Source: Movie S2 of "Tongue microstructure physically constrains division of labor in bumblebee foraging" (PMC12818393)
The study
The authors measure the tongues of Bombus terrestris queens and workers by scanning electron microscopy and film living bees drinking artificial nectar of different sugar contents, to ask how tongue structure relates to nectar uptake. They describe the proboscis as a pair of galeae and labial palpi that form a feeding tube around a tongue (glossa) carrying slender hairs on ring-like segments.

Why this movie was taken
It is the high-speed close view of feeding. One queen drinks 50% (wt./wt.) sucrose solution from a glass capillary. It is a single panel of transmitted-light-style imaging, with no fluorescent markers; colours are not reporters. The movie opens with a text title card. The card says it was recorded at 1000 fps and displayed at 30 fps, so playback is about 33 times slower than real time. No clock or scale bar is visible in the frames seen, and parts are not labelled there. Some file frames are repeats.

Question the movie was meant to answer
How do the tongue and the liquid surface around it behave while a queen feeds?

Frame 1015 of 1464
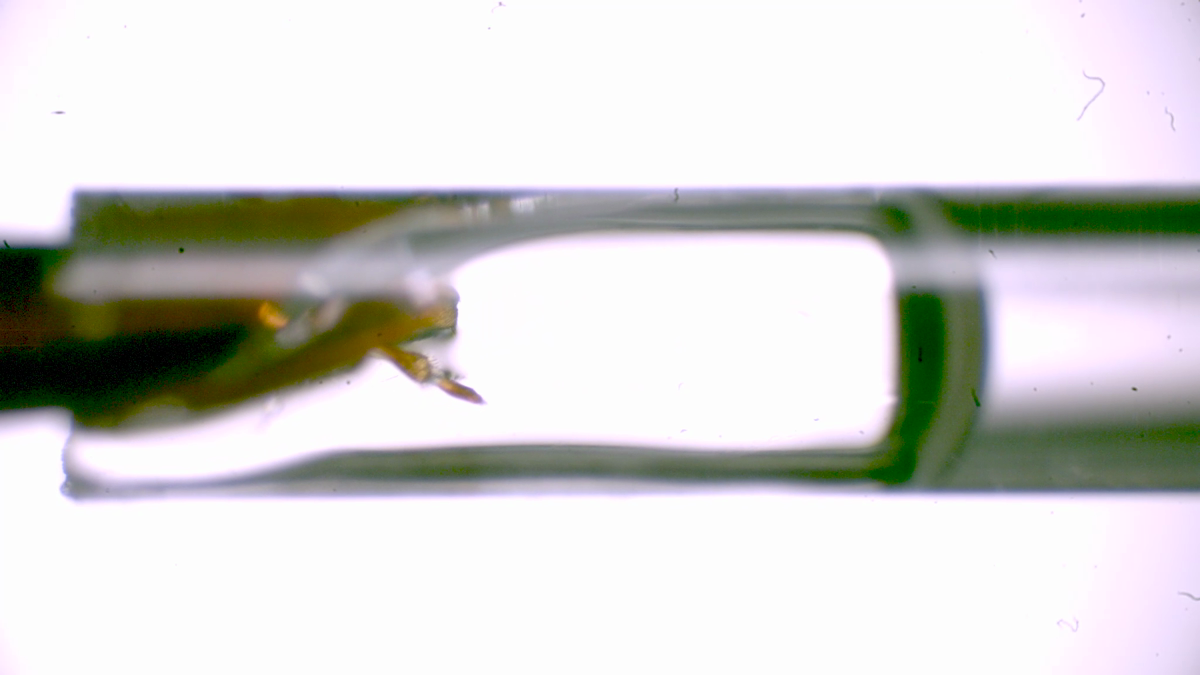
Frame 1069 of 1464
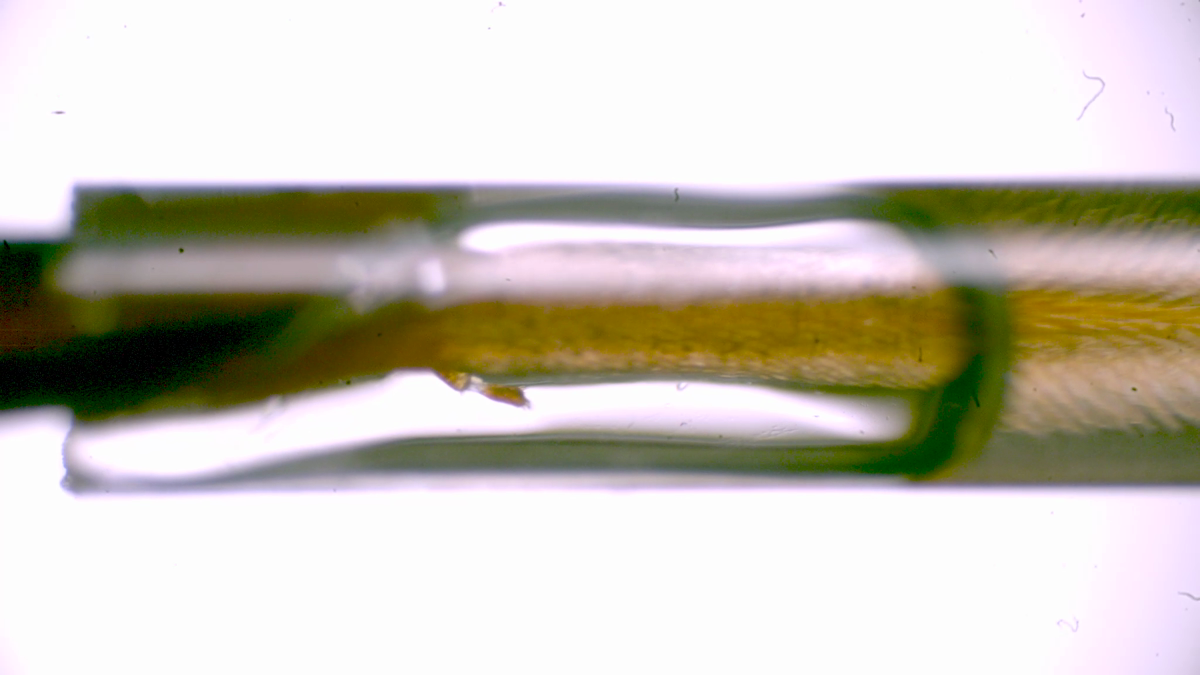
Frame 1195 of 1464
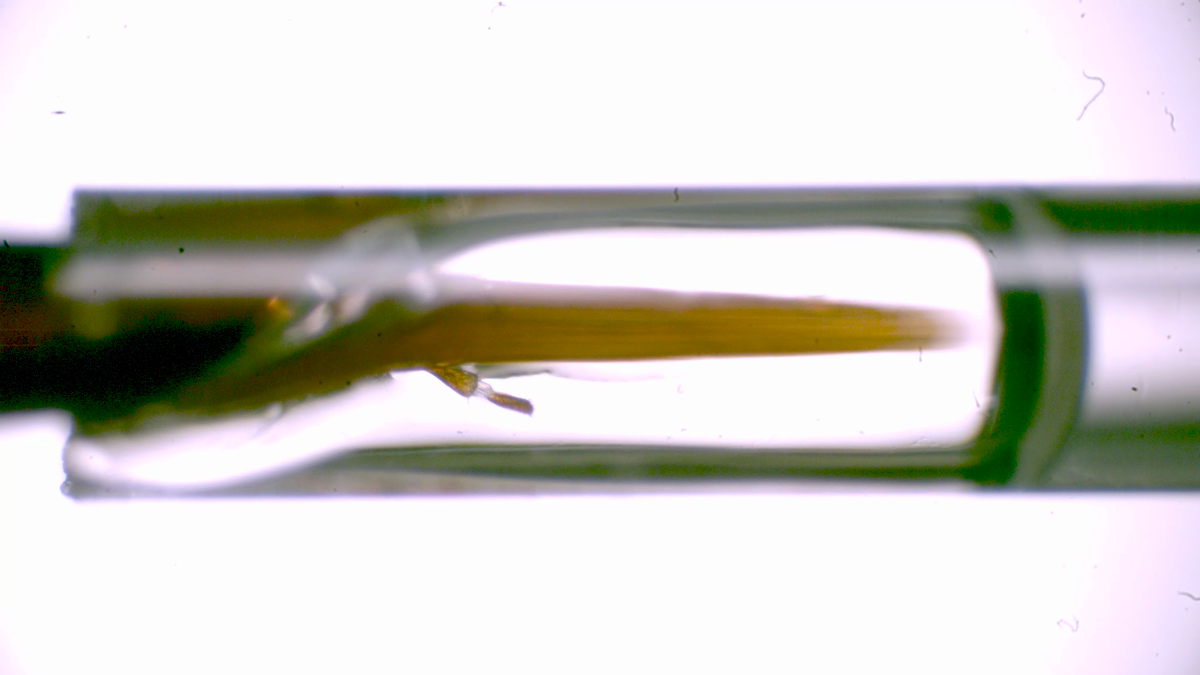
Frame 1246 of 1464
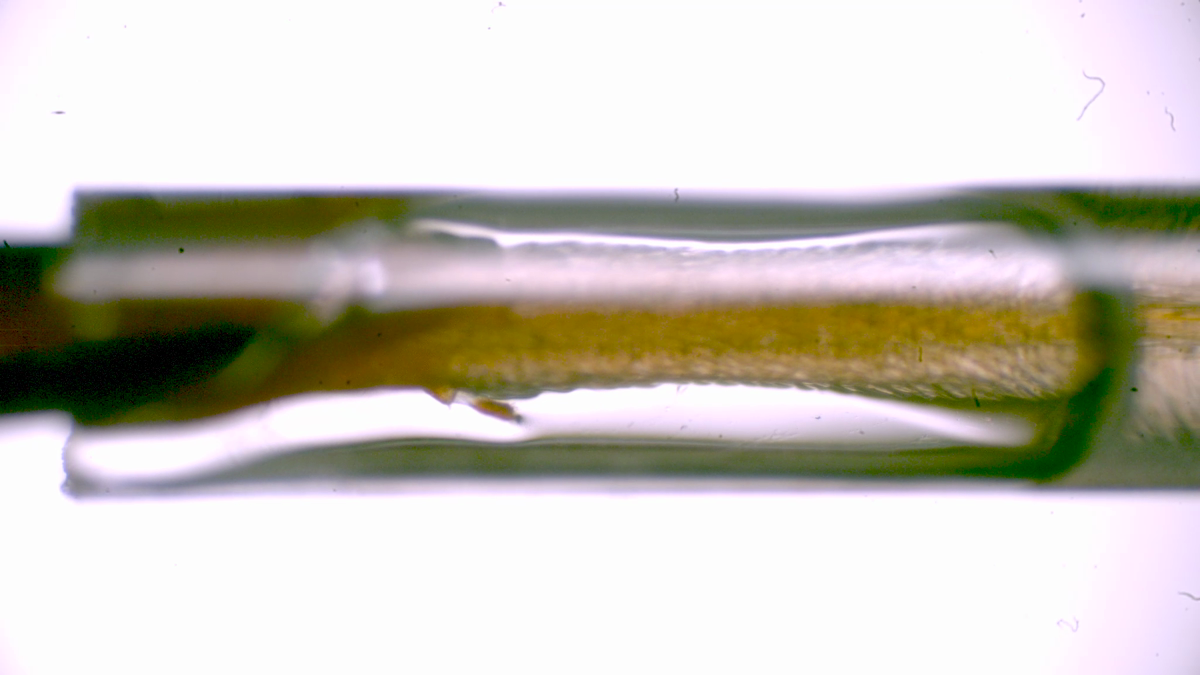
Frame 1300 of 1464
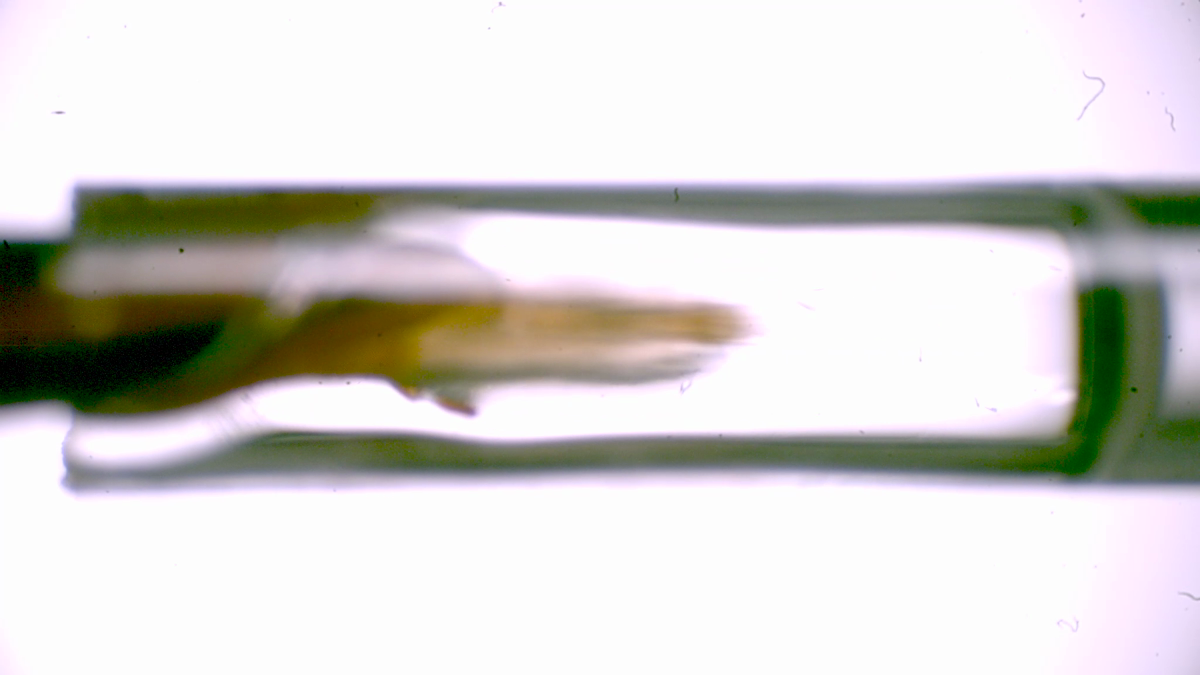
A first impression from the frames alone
Hairs rise in regular cross-bands on shaft still in air, at about the same time as on submerged shaft. At 1044, 1211 and 1378 the exposed shaft is cross-hatched or bristling while the submerged shaft shows oblique hair rows. At 1044 the notes place this before retraction begins. Drag from reversing in syrup therefore cannot be what lifts these exposed hairs. Inference: segment stretching or another internal drive erects hairs along the whole tongue, as reported for honeybees. A thin film left on the hairs cannot be excluded.

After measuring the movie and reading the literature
Bumblebee tongue hairs open before the tongue retracts
In four of four measured laps by one bumblebee queen, hairs on the part of the tongue outside the syrup pool opened while the tongue was still finishing its outward stroke, no later than the hairs inside the syrup.

What could not be tested comes first. This is one queen, in one movie, with every third frame available. The other movie does not resolve the tongue. No stroke is by a dry tongue, and nobody stretched the tongue, so the cause of hair opening is inferred, not shown.

A lapping bee shoots its tongue out with hairs flat and draws it back as a brush. As the syrup recedes, part of the extended tongue lies in the air gap before the meniscus. The first reader saw hairs rising there before retraction. In four of four measured laps that is right: the exposed shaft swells from smooth to bristling and shows 8.5-10.5 px cross-bands while its texture still moves outward, and it reverses only afterwards. But only 49-89% of the later width is reached by reversal; the rest comes during retraction, when hairs and liquid cannot be separated.

Submerged hairs open over the same frames in four of four laps, least securely in the last. On a matched measure, available in two laps, the exposed shaft is level or 1-4 frames earlier. Opening runs base first in four of four laps, and following the same material shows that at least half of that gradient is hair state, not taper. This is the opposite of opening that spreads from the meniscus. Syrup drag at reversal therefore cannot start the exposed opening.

The bands themselves are weaker evidence, since blur would hide them during the fast stroke.

Is stretch the driver? The largest measured stretch comes at or just after opening in four of four laps, 1.7-2.9% per three frames. Against this, earlier steps are hidden by blur, lap A's opening step was untracked, lap B's peak is within error of later steps, a coarser search in lap C saw no clear gradient, and stretching continues in retraction. Honeybee work links stretch and hair angle, including in dead tongues, which makes stretch my best explanation at about 60%. Flattened hairs springing back through a syrup film remains possible at about 28%, and the small lead of the exposed shaft could favour it.

The source paper shows a bristling exposed shaft (Fig. 1F), has no hair motion in Fig. 2, and models opening over the retraction time without measuring it. Honeybee papers already report flat hairs in protraction and opening near its end. What is left as new is the within-tongue comparison and base-first order in one bumblebee queen. A bumblebee papillae paper that I could not open may already contain it.

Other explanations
1. Elastic springing-back of flattened hairs slowed by viscosity: about 28%. The test needed is opening time in dry air or at different viscosities; it cannot be run here. For: a syrup film is likely; submerged hairs keep spreading about 10-15 frames; the exposed shaft is 0-4 frames earlier on the matched measure in A and B; the supplement models opening this way. Base-first order also fits, since the base slows first or is less drag-loaded (inference). Against: hairs stay flat for hundreds of pixels after leaving the tube. Stretch and recoil may act together.
2. Syrup drag on reversal lifting the exposed hairs: about 2%. 4 of 4 laps open before reversal; hairs slant toward the tip, so retraction drag should fold them (inference). Drag could still affect the 11-51% of widening that follows reversal.
3. Capillary uptake from the meniscus: about 5%. It predicts opening from the meniscus headward; 4 of 4 laps run base first. Film may explain much of the later swelling.
4. Blur, taper or refraction artefact: about 3% for the opening. The material-frame test limits taper. Refraction prevents comparing widths, so only timing is compared.
5. Inertia at stroke end: about 2%; it should flatten tip-pointing hairs (inference).

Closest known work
Nearest opened: PMC8465255 (honeybee review, opened in part). Same: erection is coordinated with segment elongation, alive and in stretched dead tongues, and is out of step with tongue displacement. Left as new: the same association in one bumblebee queen, with exposed and submerged parts of one tongue compared in the same lap, and a base-first order.
PMC4597227 (honeybee, opened). Same: hairs flat in protraction, opening around its end, argued to be actively controlled. Differs: puts opening at the beginning of retraction; here exposed hairs open before local reversal in 4 of 4 laps.
PMC12818393 (source, opened).
Lechantre et al. 2021 PNAS, "Essential role of papillae flexibility in nectar capture by bees", is cited in the review, was not found by search and was not opened; it could already contain this timing.

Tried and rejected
Automatic meniscus position from the dark ring: confounded by bending and shadow. Cross-band fraction as a clock: blur hides bands in fast motion. Lower edge at x=500: contaminated by the labial palp. Short-range correlation failed in fast steps; wide search with quality gates replaced it. Low-threshold submerged edges jump to the dark wall (about 90-100 px) and were checked at three thresholds. Submerged-versus-air width ratio: refraction. My first statement that submerged timing matched rested on laps A and B; C and D were then measured.

